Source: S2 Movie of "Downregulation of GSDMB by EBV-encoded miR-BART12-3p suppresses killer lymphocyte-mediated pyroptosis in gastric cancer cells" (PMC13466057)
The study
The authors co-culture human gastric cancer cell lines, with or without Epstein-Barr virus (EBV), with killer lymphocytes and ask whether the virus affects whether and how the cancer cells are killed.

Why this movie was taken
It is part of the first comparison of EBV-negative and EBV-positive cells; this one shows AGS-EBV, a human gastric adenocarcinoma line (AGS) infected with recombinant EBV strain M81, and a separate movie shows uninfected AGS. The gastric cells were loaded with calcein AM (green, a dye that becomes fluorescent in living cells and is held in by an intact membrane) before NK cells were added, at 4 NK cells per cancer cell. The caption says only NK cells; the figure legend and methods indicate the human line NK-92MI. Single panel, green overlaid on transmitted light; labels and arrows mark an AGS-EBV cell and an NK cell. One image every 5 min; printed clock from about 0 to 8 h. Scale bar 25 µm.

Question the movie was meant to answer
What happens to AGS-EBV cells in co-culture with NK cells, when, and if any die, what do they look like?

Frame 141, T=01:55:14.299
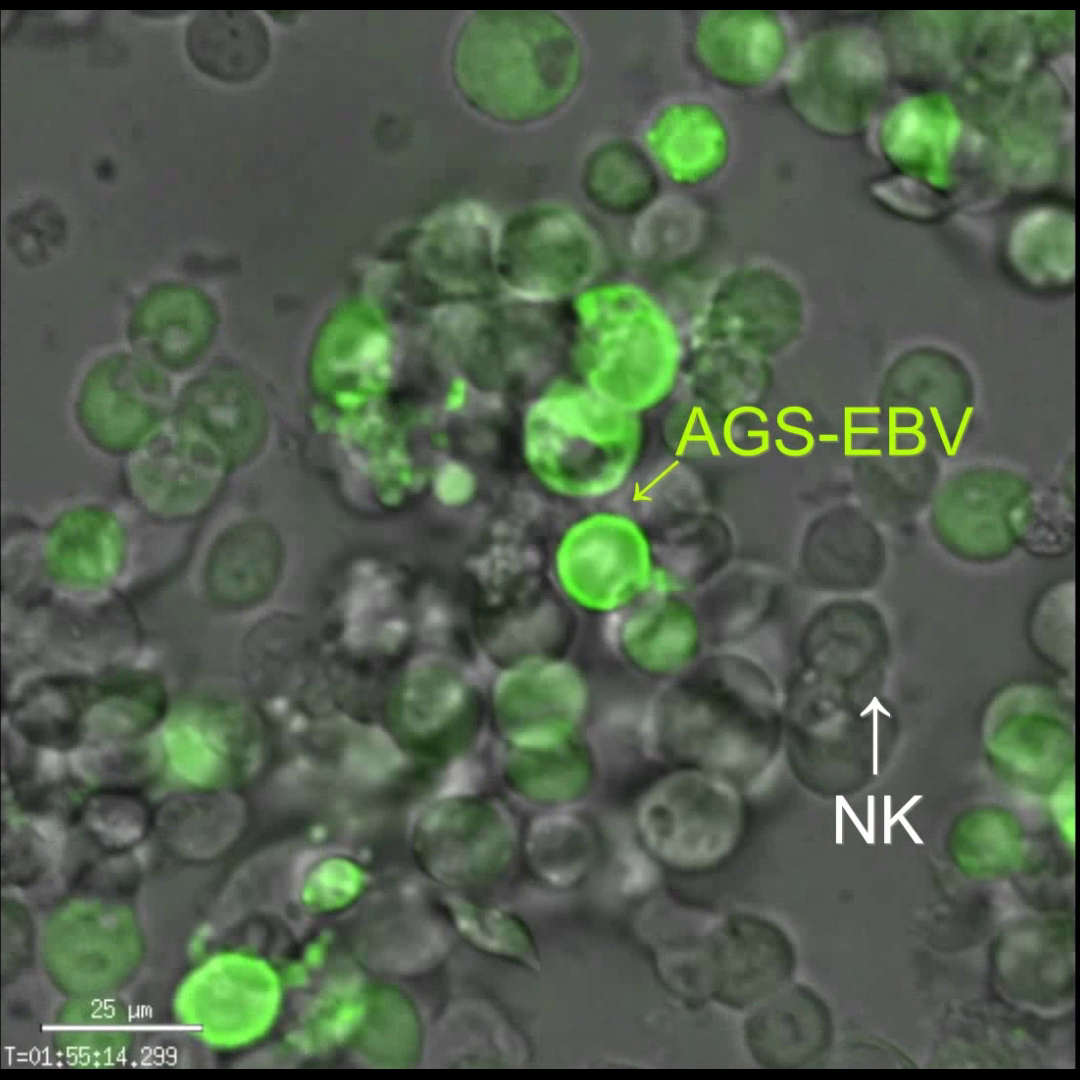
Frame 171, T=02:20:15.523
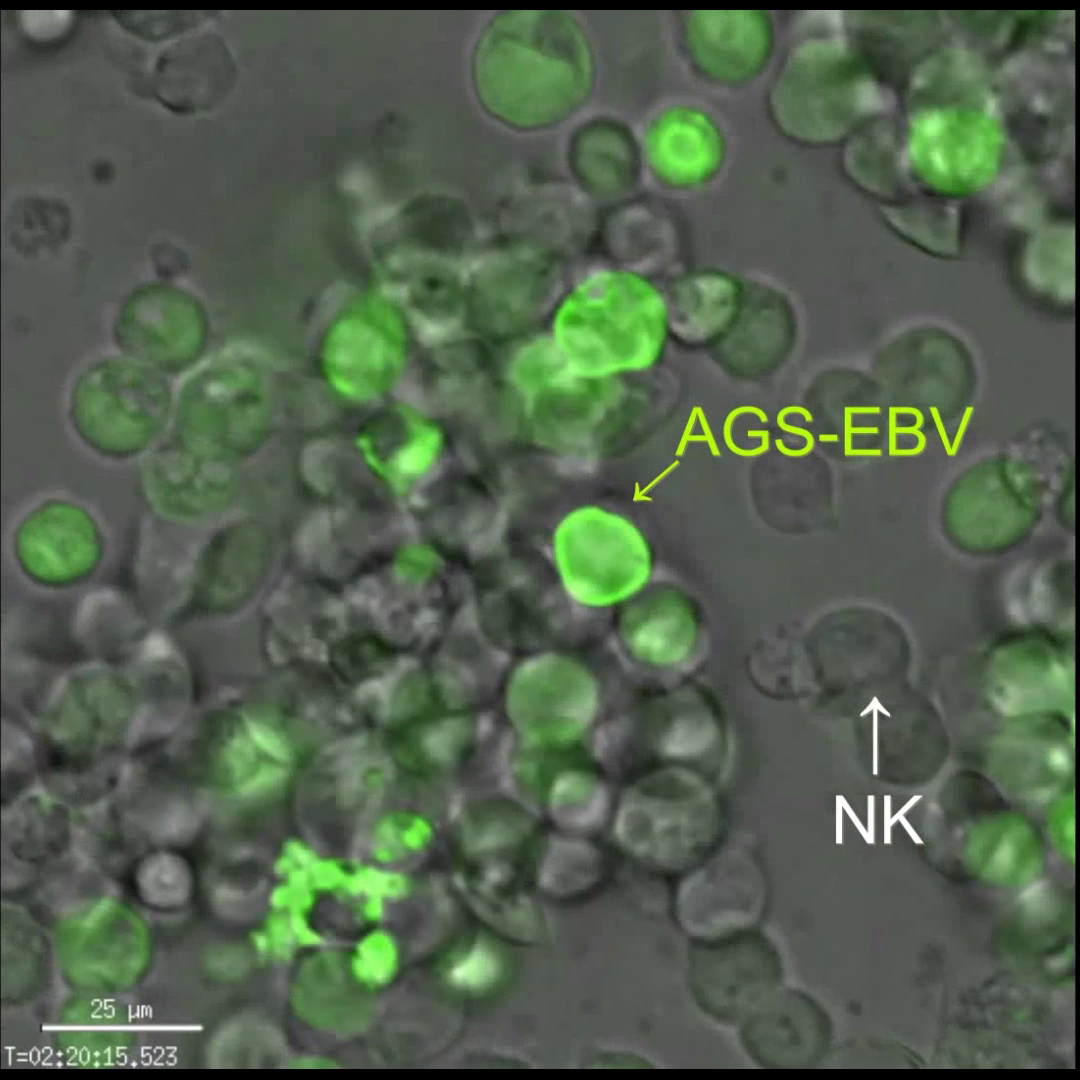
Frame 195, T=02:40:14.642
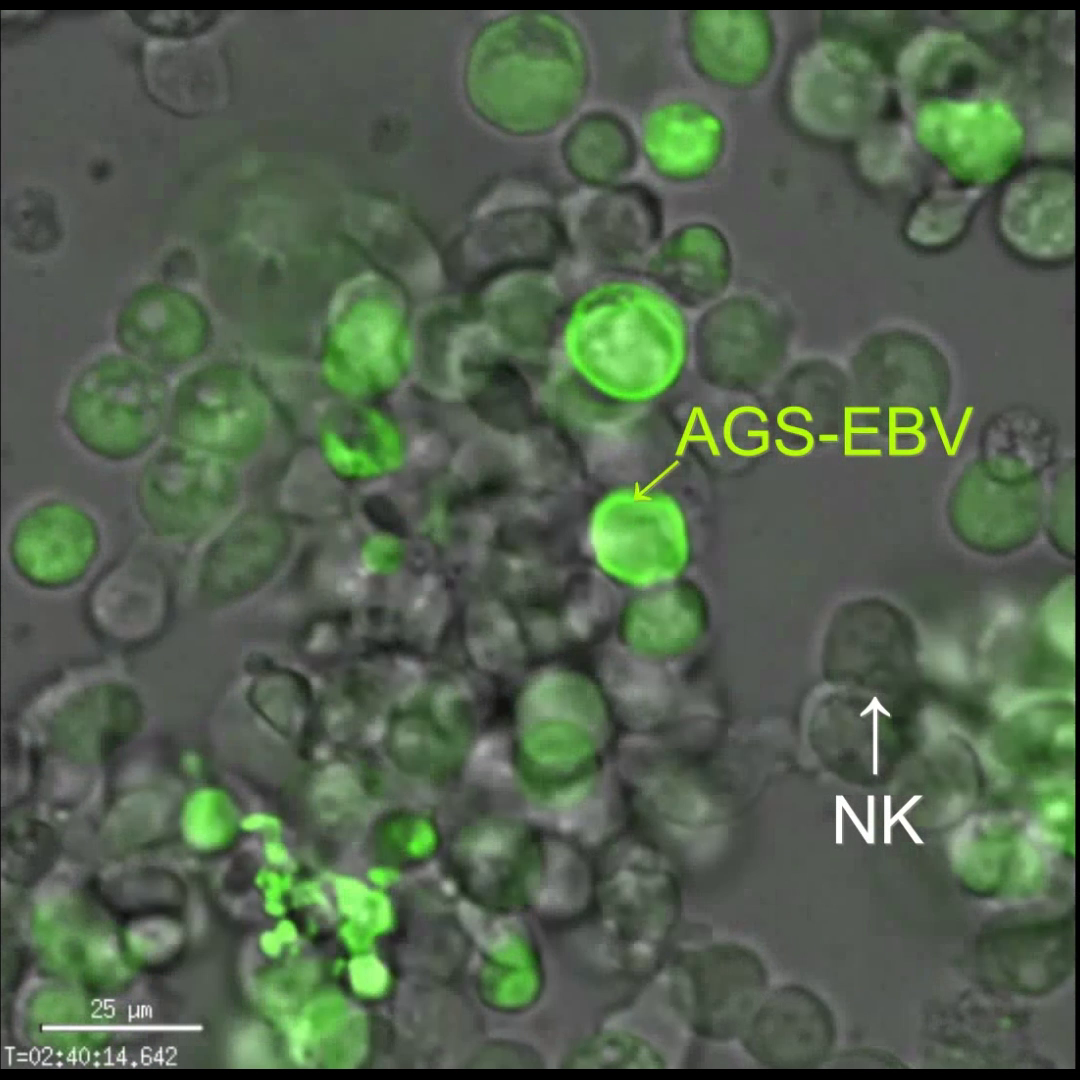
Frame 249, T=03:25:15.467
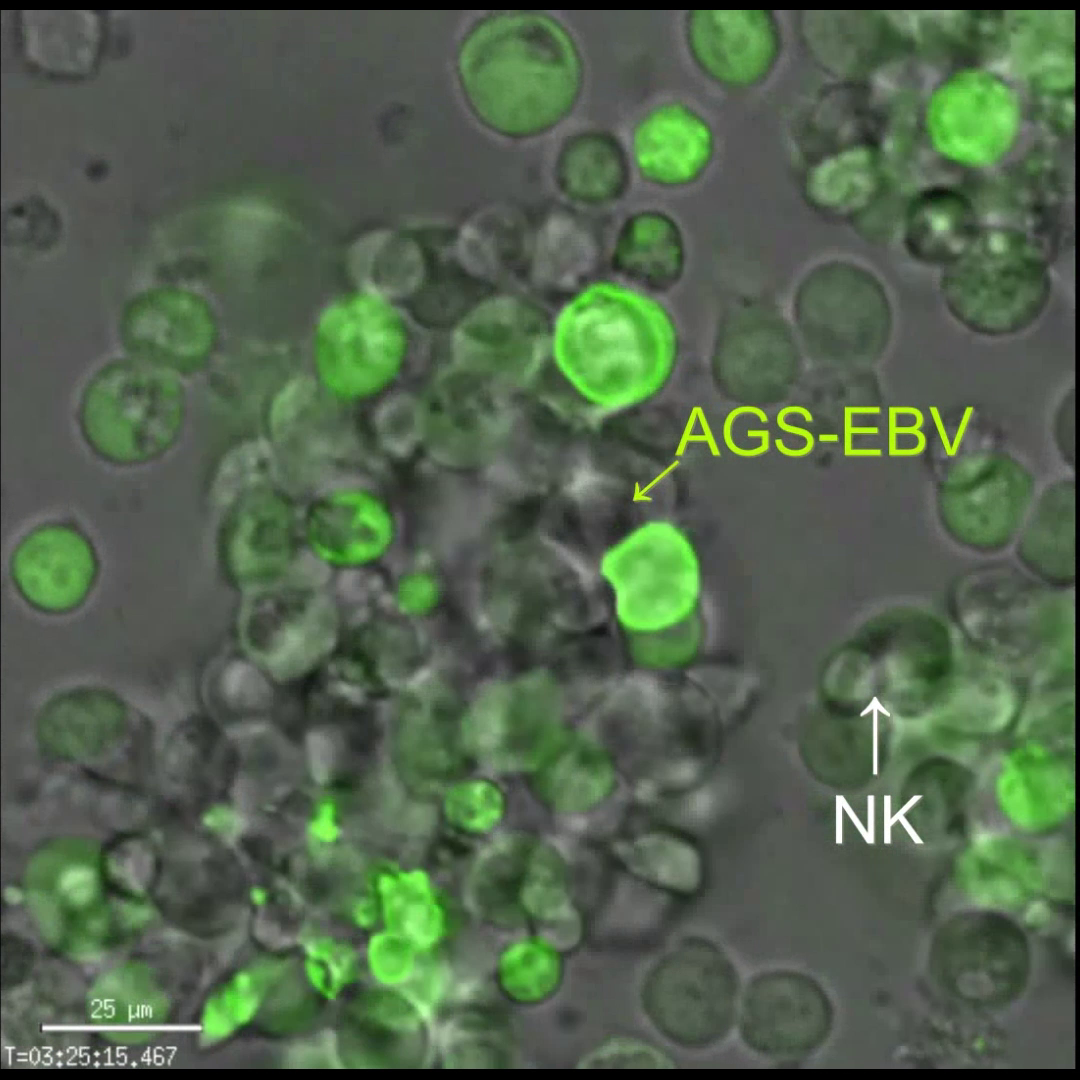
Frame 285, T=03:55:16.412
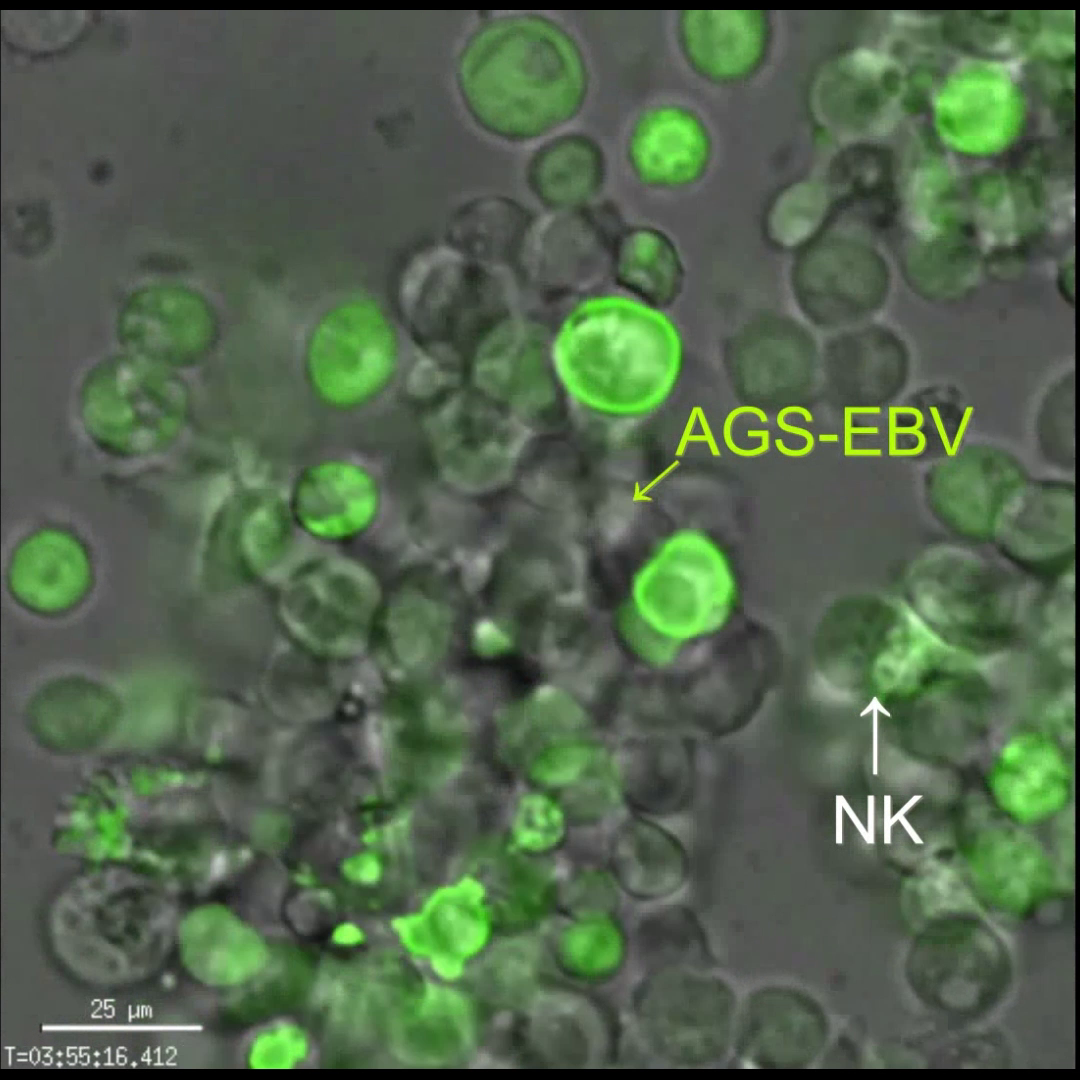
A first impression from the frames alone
A target that fragmented may have re-rounded and survived (anastasis-like recovery). Seen: the target blebs into ragged pieces by 1:55. Bright material at nearly the same site is a compact crescent at 2:20-2:40, a ring at 2:55 and a rounded body by 3:10-3:25. A rounded, calcein-bright body with dye-free compartments then stays there to 8:00. Bright cytoplasm around dark compartments looks more like one continuous cell than bright debris inside a dark phagocyte. Inference: sublethal attack followed by recovery, which is known for other apoptotic cells. Debris wrapped round an unlabelled cell, or a swapped cell, would look similar.

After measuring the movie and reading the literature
Shattered cancer cell re-gathers into a round body
One virus-carrying cancer cell attacked by killer cells broke into glowing pieces, and within about an hour much of the glow was back in one smaller round body that stayed to the end of the film, but this was seen once and nothing shows that the body was a living, recovered cell rather than a packed corpse or debris on another cell.

Survival, the interesting part, cannot be tested here: the movie has no target nucleus, NK label, membrane-integrity dye or depth. What follows is one event.

The event is there. The lower cell of a touching pair is smooth until 1:30, ragged at 1:35 and in pieces from 1:40 to 2:05. At 2:10 the pieces draw into one strip, then a crescent round a dark area, at 2:55 a smooth ring, and from about 3:00 a round body with dark compartments still present at 8:00. Outline solidity rises from 0.75 to 0.98. The body is mostly 12-13.5 um across against roughly 17 um before. Much of the dye is in it, but sums vary and later exceed the start, so conservation is not established. An 18-um step at 2:50-2:55 is the weak link; only one such object is visible on either side.

Calcein reports a sealed membrane, not life. A 6-um piece, probably shed by this cell, keeps steady brightness for nearly two hours. The annotated target's beads pull together within five minutes. An unlabelled round cell near the NK label touches a bright blob and becomes a bright shell with crescents, so dye round dark compartments does not mark one continuous target, as the first reader argued. That precedent is single, dimmer and shorter-lived. Debris lies on an unlabelled outline at 1:55-2:10.

The body moves faster than intact targets: 6 of 12 steps exceed 5.5 um, the largest of 22 for the annotated cell. Yet 5 of 19 steps of the small piece do too, so drag is enough.

The best account is re-gathered apoptotic remains, condensed or on or inside another cell (about 70%). Against it, the body stayed smooth and sealed for five hours. Recovery is about 15%.

It does not clearly repeat: 1 of 2 followable fragmentations in S2 (a check is the failure; a third came too late), and 0 of 3 judgeable other movies. S4 rounds only temporarily, S1 loses dye, S13 shows none at sampled frames; S5 and S11 cannot decide.

The passages I read and Fig 1, seen whole, report apoptosis with apoptotic bodies, not recovery; Figs 4C and 6G and S2-S4 Figs were not opened. Fragment reunion is known after drug wash-out, and recovery from sublethal T-cell hits is known. What would be new, reunion and survival under continuing NK attack, is unproved.

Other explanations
Recovery (anastasis-like): about 15%. For: near-continuous 5-min sequence, much of the dye in one object, smooth outline for 5 h; fragment reunion filmed elsewhere. Against: 1 of 2 followable fragmentations, 0 of 3 judgeable other movies, killers never removed, size not regained, no spreading or division, brightness falling late while a reference cell is steady, faster movement than intact targets, probable dead piece behaves alike. Living target round an internalised NK cell: about 4%; gives dark compartments (a check abstracts) but needs a living target after fragmenting. Swap with another labelled cell: about 10%; the 18-um step allows it, no second source or remnant in plane. Splice, drift or display artefact: about 1%; regular steps and a steady isolated cell.

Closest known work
Nearest opened: PMC6170572 (passages), anastasis review: HeLa fragments/apoptotic bodies coalesce to normal morphology after staurosporine wash-out, H446 after ethanol. Same: fragments re-join. Differs: stimulus removed there; here NK attack continues and recovery is unproved. Left as new: one unproved example under continuing NK attack. Also opened: PMC8410835 (passages): tumour cells survive sublethal CTL hits (nuclear-envelope leakage repaired, median 49 min). Same: lymphocyte attack; differs: CTLs, and no recovery from whole-cell fragmentation in the passages read. Abstract only, not opened: PMC5310529 (anastasis transcriptome), PMC10427869 (NK cells take tumour antigen by trogocytosis), PMC9016064 and PMC3824662 (killer cells inside tumour cells). No paper found in checks on fragment reunion of EBV-positive gastric cells under NK attack; titles and abstracts only.

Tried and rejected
A check 'body' track: switched to the upper neighbour after 207, not used; its intact-cell steps are used. A check tracks: fragments and merges, position guides only. Dye conservation as proof of one cell: rejected, since later sums exceed the start. Following the ~6 um piece to 8:00: it shrinks from 285 and is lost by 303; the small body beside the target later may be another object. Movement as proof of an NK carrier: rejected, since a passive piece moves alike. My first report said 'one large step only'; in fact 6 of 12 steps are large.

